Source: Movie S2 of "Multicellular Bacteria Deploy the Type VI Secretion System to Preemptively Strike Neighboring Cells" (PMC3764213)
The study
P. mirabilis cells elongate and swarm in groups over agar, and swarms of different isolates can form a visible boundary, the Dienes line, where they meet. The authors use mutants, competition assays and live microscopy to ask what underlies this, including any role of the type VI secretion system (T6SS), a contractile puncturing device.

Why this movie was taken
To view two opposing swarms live on agar after they merged. Wild-type HI4320 expresses VipA::sfGFP (green), a T6SS sheath protein fusion induced by 10 mM arabinose; mutant 9C1, a transposon insertion in PMI0756, expresses dsRED (red). The stated field is about 3 mm beyond the merge point, on the 9C1 side. Panels: merge (top left), brightfield (top right), green (bottom left), red (bottom right). The clock runs 00:00 to 01:20, probably min:s; no scale bar is visible. The paper does not identify the bright green band at the bottom; its fit with the stated field is uncertain.

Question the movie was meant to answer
After the swarms have met, where are cells of each strain in this field, and do they move?

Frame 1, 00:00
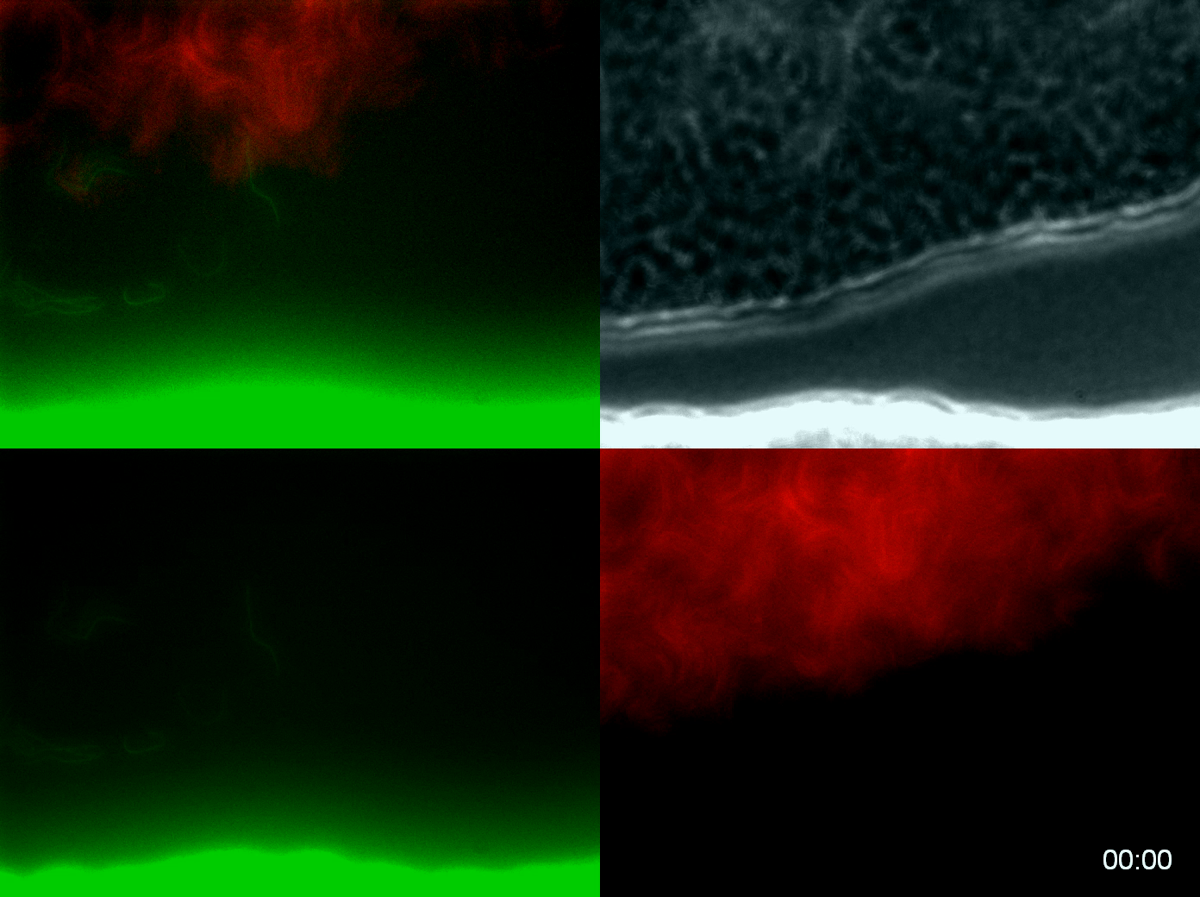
Two populations of Proteus mirabilis share this agar surface: wild-type HI4320 making VipA::sfGFP, and mutant 9C1 making dsRED. In swarming generally, elongated, heavily flagellated cells align side by side and move as rafts through a thin fluid film. VipA is a subunit of the T6SS sheath, whose contraction drives a puncturing tube into an adjacent cell, so attack needs close contact. Other work shows that 9C1 has lost pefE, an immunity gene, and so cannot resist wild-type attack (PMC5714391). The fusion marks wild-type cells that make sheath protein; firing cannot be read from it at this magnification. The movie asks which strain occupies this territory after the swarms meet, and whether its cells still move.

At the start, 9C1 forms a dense, continuous community, its dsRED signal streaked and swirled as expected of aligned rafts. The displayed dsRED fades before the rim of the textured brightfield layer, but dimmer 9C1 cells may reach it. Wild-type cells are sparse here: a few faint, curved VipA::sfGFP strands, single long cells or small rafts, lie near this rim and deeper in. This suggests that some wild-type cells have entered the mutant's side. The saturated band is probably the dense wild-type swarm, and the smooth zone bare agar not yet covered: a companion movie of the same two strains shows the same arrangement where their fronts have not yet closed. None of the strands lies in that gap, although the band's glow could hide dim cells. One frame cannot show movement or killing.

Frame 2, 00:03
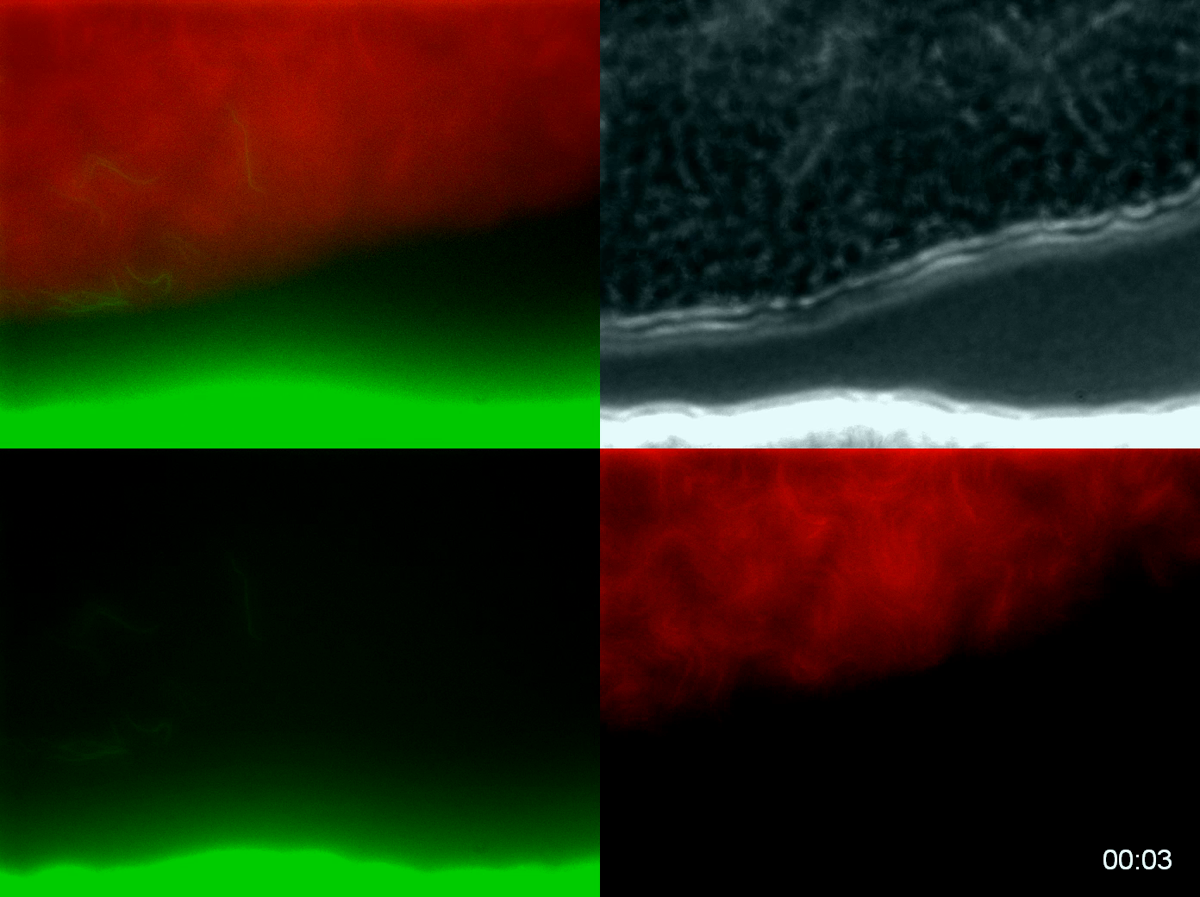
Both strains are moving inside a layer whose outer edge barely shifts in this time. Over three seconds, the 9C1 community reorganizes its dsRED streaks and swirls and the brightfield texture rearranges, but the layer's edge does not visibly advance, so motility here circulates cells far more than it expands the swarm.

The wild-type strands move too, assuming each is the same strand in both frames. One shifts deeper into the 9C1 mass by about a quarter of its length and straightens, a looped one near the edge opens into a wave, and a small raft slides along the edge. Such bending fits long swarmer cells, which in P. mirabilis are much less stiff than ordinary cells (PMC6786863). Their differing paths argue against drift of the whole field, but flagellar propulsion cannot be separated from carriage by neighbouring 9C1 cells.

The sudden spread of dsRED in the merge is a display change, since the red panel's margin barely moves. With this display, dim dsRED extends close to the textured edge, so these wild-type cells lie among 9C1 cells. No killing is visible.

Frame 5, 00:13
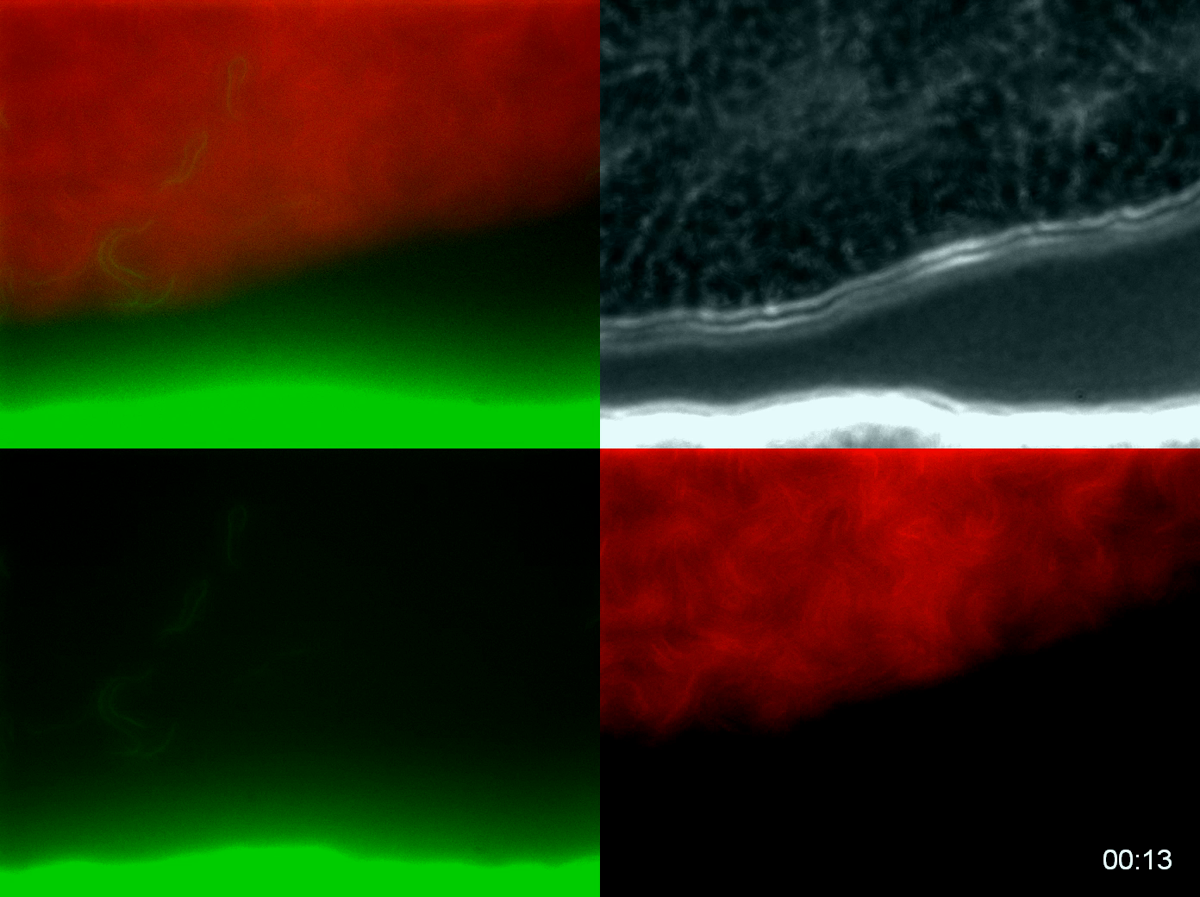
Wild-type cells stay motile and flexible among the 9C1 cells over these ten seconds. The strand deepest in the mutant community keeps travelling away from the edge, roughly along its own long axis, and its leading end hooks over until it looks like a narrow hairpin. A second strand moves inward behind it and also comes to look doubled; either could be one folded cell or two cells side by side. Travel along the long axis fits flagellar propulsion, with crowding probably bending the front, though carriage by moving 9C1 rafts is still possible.

Near the edge, several wild-type strands gather into a C-shaped raft that holds its curve while a neighbour slides along the boundary. Side-by-side cells may be turning together there, as swarm rafts do.

9C1 keeps reshuffling its dsRED swirls. The red panel brightens abruptly but the merge hardly does, so this is mostly a display change and does not show 9C1 cells filling in the margin. The brightfield edge bulges outward very slightly in places. No 9C1 lysis or arrest is evident.

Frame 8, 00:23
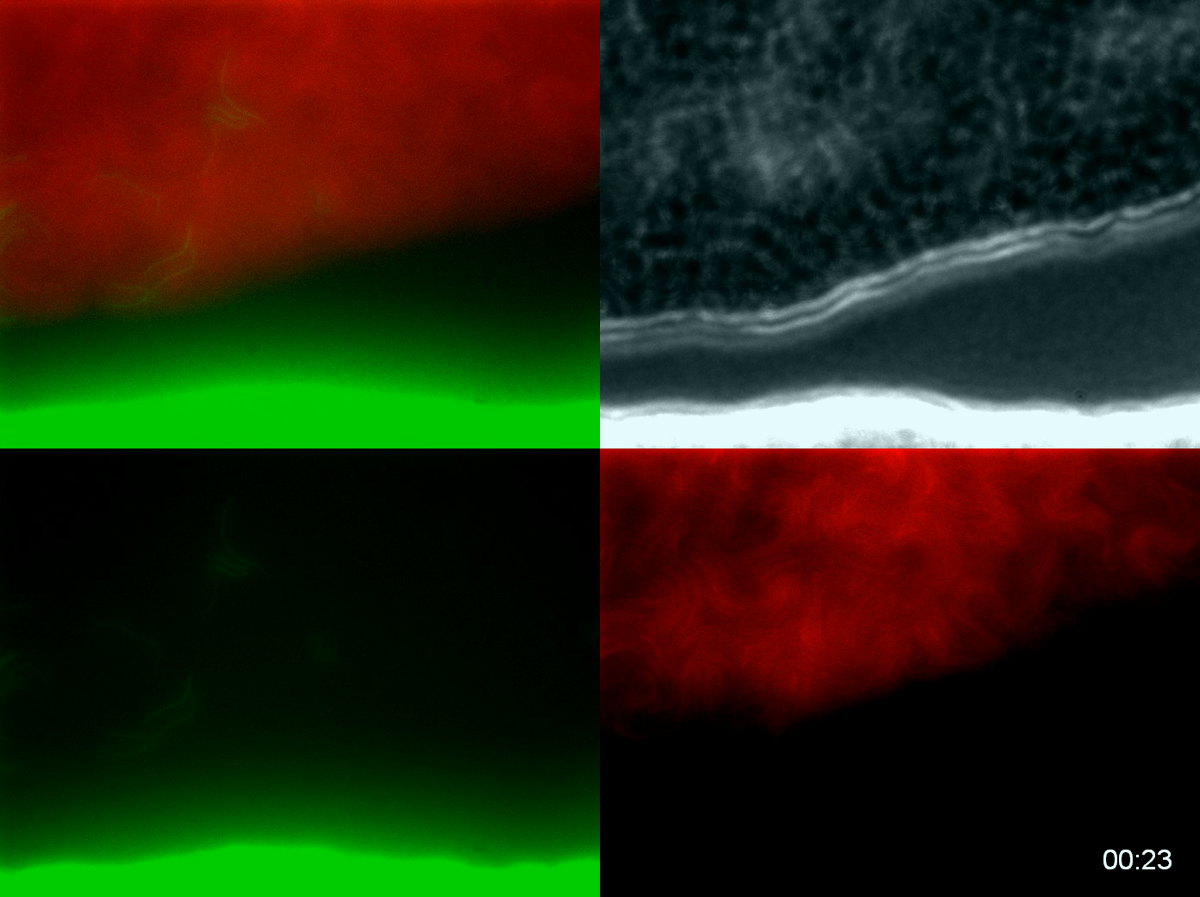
Wild-type cells keep regrouping inside the 9C1 community, joining some rafts and leaving others within seconds. The trailing inward-moving strand catches up with the leading one. It then swings across the leader's path, so the two appear to meet at an angle rather than lie parallel. That bundle now fans into several strands, which favours side-by-side cells over one folded cell, though overlap is possible. Nearer the edge, the C-shaped raft loosens and splits: one part draws out into a diverging bundle, and another strand probably separates inward. More wild-type strands enter from the side where the gap between the swarms is narrowest. Such rapid exchange of partners is typical of swarm rafts, and the mixed headings again argue against bulk drift.

9C1 also keeps swirling. Its dsRED dims in patches, while its faint outer margin in the merge does not retreat. Cells moving away, a thinner layer or a change in focus could explain this; it is not evidence of killing. The layer's edge barely moves.

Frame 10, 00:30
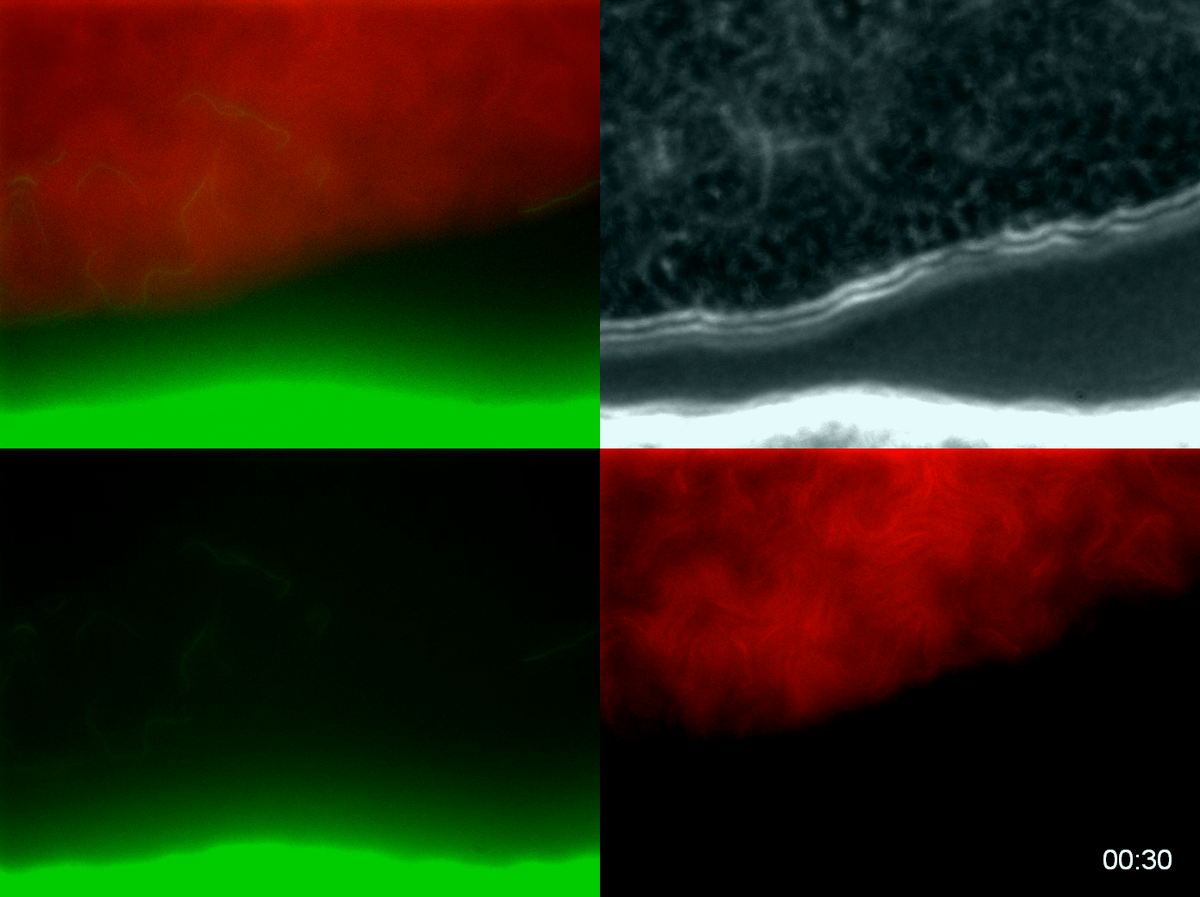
Wild-type cells keep realigning within the 9C1 community, and crossed cells become side-by-side rafts within seconds. The deepest VipA::sfGFP strands, fanned out and meeting at an angle before, draw into one long, wavy bundle with a hooked end. Collisions between long, flexible swarmer cells probably produce this alignment, with flagellar bundles helping to hold neighbours together.

Nearer the edge, the diverging bundle breaks into separate bent and looped strands, while another group swings into an arch with its strands trailing behind. Rafts thus form and dissolve at the same time, close together.

A further wild-type strand enters along the layer's edge, far from the others, and follows its contour. The edge of the fluid film probably confines and steers such cells.

9C1 remains active too: its dsRED swirls reshape and its margin shifts slightly in places, yet the brightfield edge does not advance. Neither strain shows visible arrest, and killing cannot be judged here.

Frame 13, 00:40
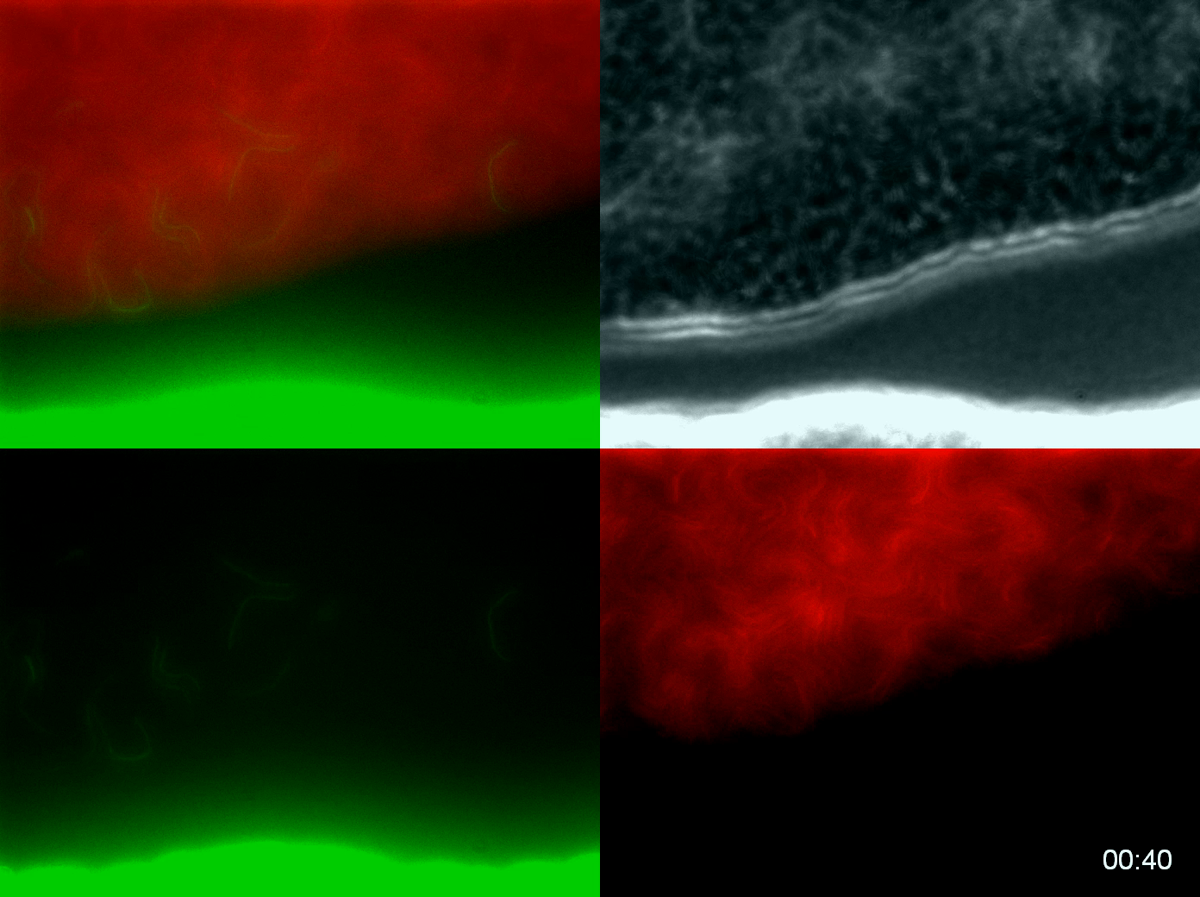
The wild-type cells steer individually, and the layer's edge guides them only briefly. The strand that had been following the edge curls its leading end inward, and the rest follows round the bend. Within ten seconds it is an arc lying inside the 9C1 community. This weakens my idea that the film edge confines such cells. Because the body follows its own front, the strand is probably self-propelled by flagella, although neighbouring 9C1 cells may deflect it.

The deepest VipA::sfGFP bundle comes apart within about three seconds into a leading and a trailing strand, so it held at least two cells. The leader makes the U-turn alone: it bends into a V, and its front then points back toward the margin. The trailing strand catches up and lies alongside it again by 00:40. Penetration is therefore not a one-way advance, and a raft can part and re-form around one cell's turn. Closer to the edge, the arched strand straightens and probably joins its neighbour in a new raft, while another strand folds into a U with its bend against the boundary.

9C1 cells remain motile, their dsRED arcs turning and regrouping throughout; their sharper outlines may partly reflect focus. The edge barely moves, and neither strain visibly arrests.

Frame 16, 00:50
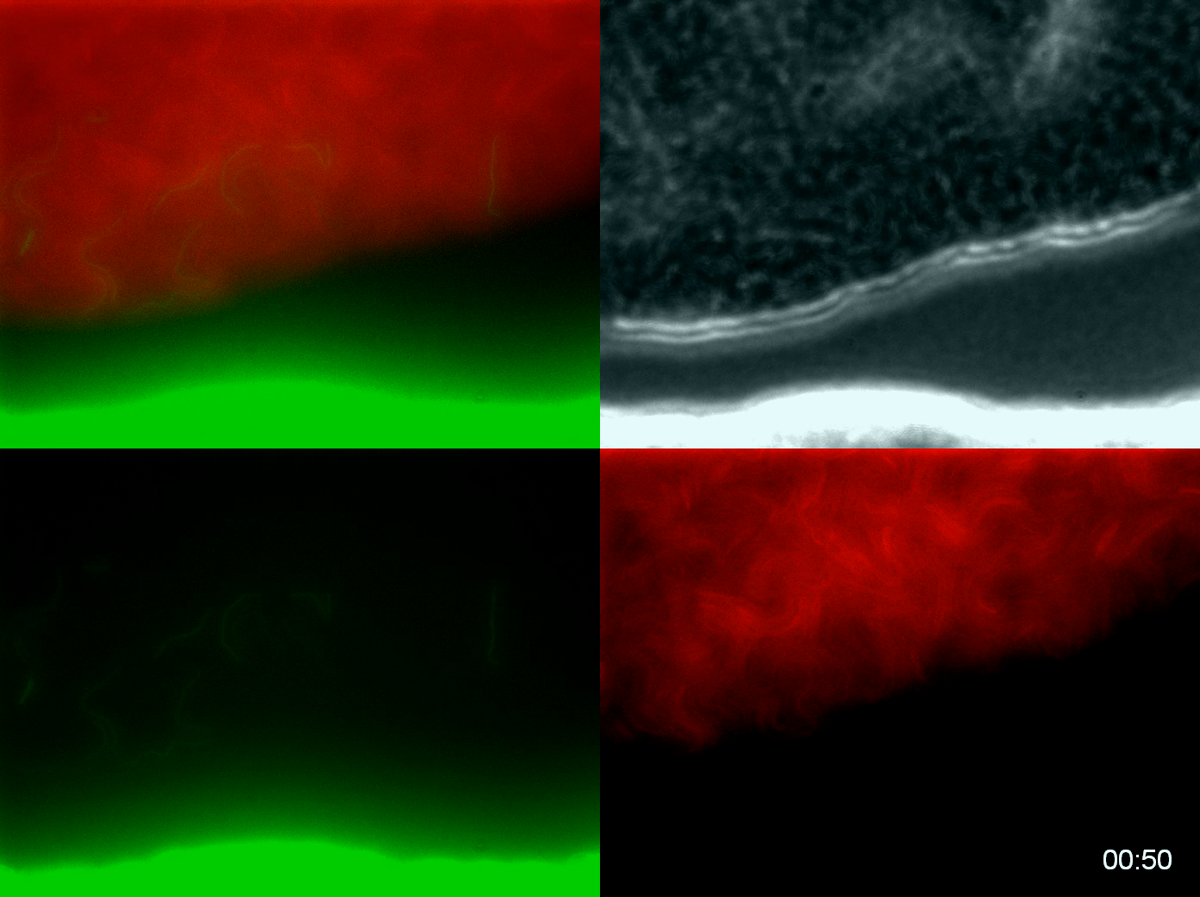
The wild-type cells stay motile, but over these ten seconds they mostly bend, slide past one another and regroup rather than advance further. The two deepest VipA::sfGFP strands slide along each other, overlap as one broad arc by 00:46, then part by 00:50. One keeps the arc; the other hooks over at its far end. A neighbouring wild-type group first curls and splits, and one part then draws out into a wave that reaches almost to this arc, perhaps the start of another brief raft.

The strand that had left the edge curls its inner end, then straightens nearly upright to the boundary, while its outer end barely moves. That pause tempers my earlier case for self-propulsion: surrounding 9C1 cells could be bending it, or it may be stalling or reversing. The U-shaped strand probably lifts its bend off the boundary and joins a neighbour in a shallow S, so contact there is again temporary, although another thin strand still lies along the edge.

9C1 cells keep turning over their dsRED swirls. The layer's rim flickers locally in brightfield, probably as cells or film thickness shift, and its outer edge barely moves. Neither strain shows general arrest.

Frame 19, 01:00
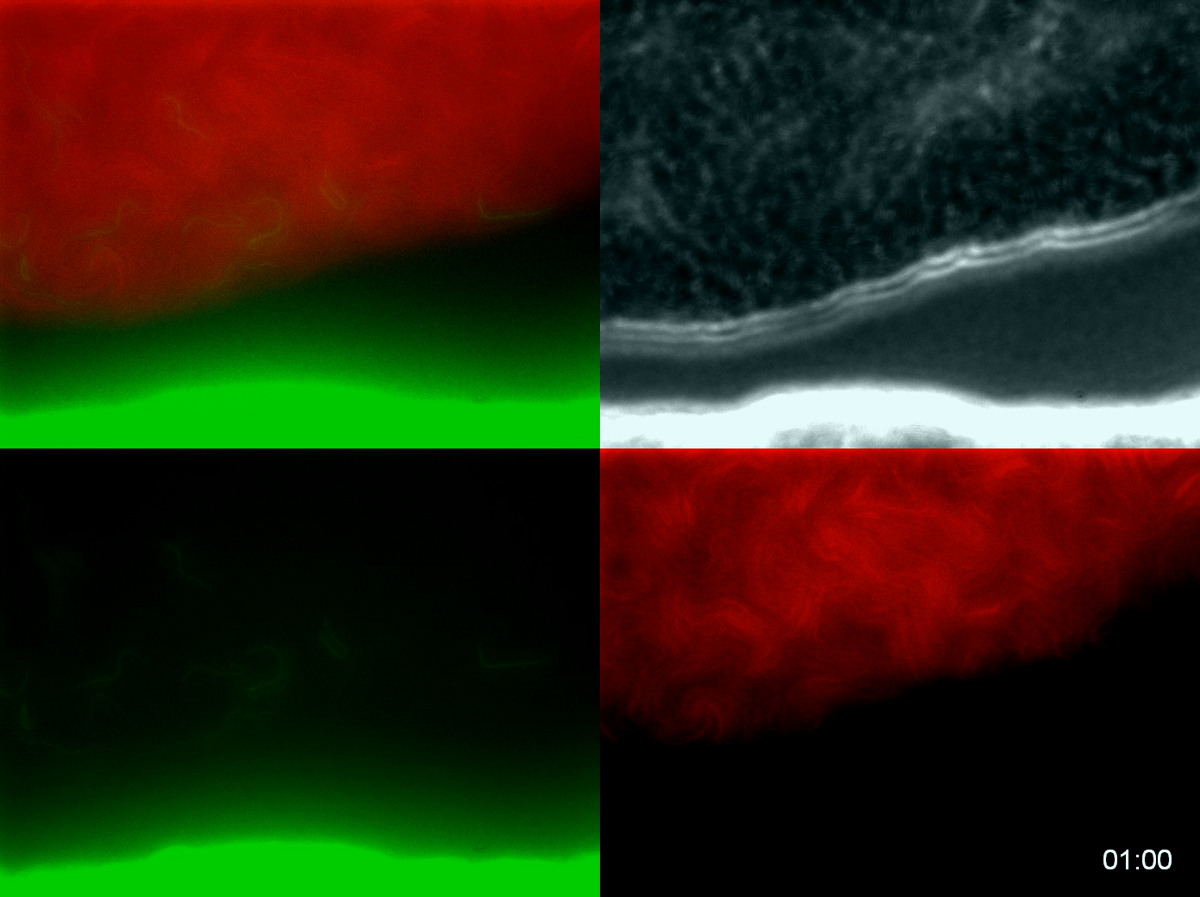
A wild-type cell, or a tight raft of cells, reverses near the layer's edge, the clearest sign of self-propulsion so far. The upright VipA::sfGFP strand sends its formerly lagging outer end back along the edge. The inner arm then shortens as the edge arm lengthens, with the bend staying almost in place. Threading through a fixed bend is hard to explain by passive carriage, so the earlier pause was probably a reversal. In swarming E. coli, jammed cells back out in this way, either by reversing their motors or by the flagellar bundle rolling to the other end (PMC7326100).

The deepest wild-type strands, already apart, take separate courses. The arc curls back toward the margin as a hook. The strand that had hooked at its far end folds into a tight hairpin beside it. The neighbouring wave probably slips past the arc and becomes the deepest strand, though crossings make identities uncertain. Wild-type cells therefore mix within this community rather than advance as a front.

9C1 cells keep circulating and form a tight dsRED whorl near the margin, while the layer's edge creeps outward only slightly. Neither strain shows general arrest.

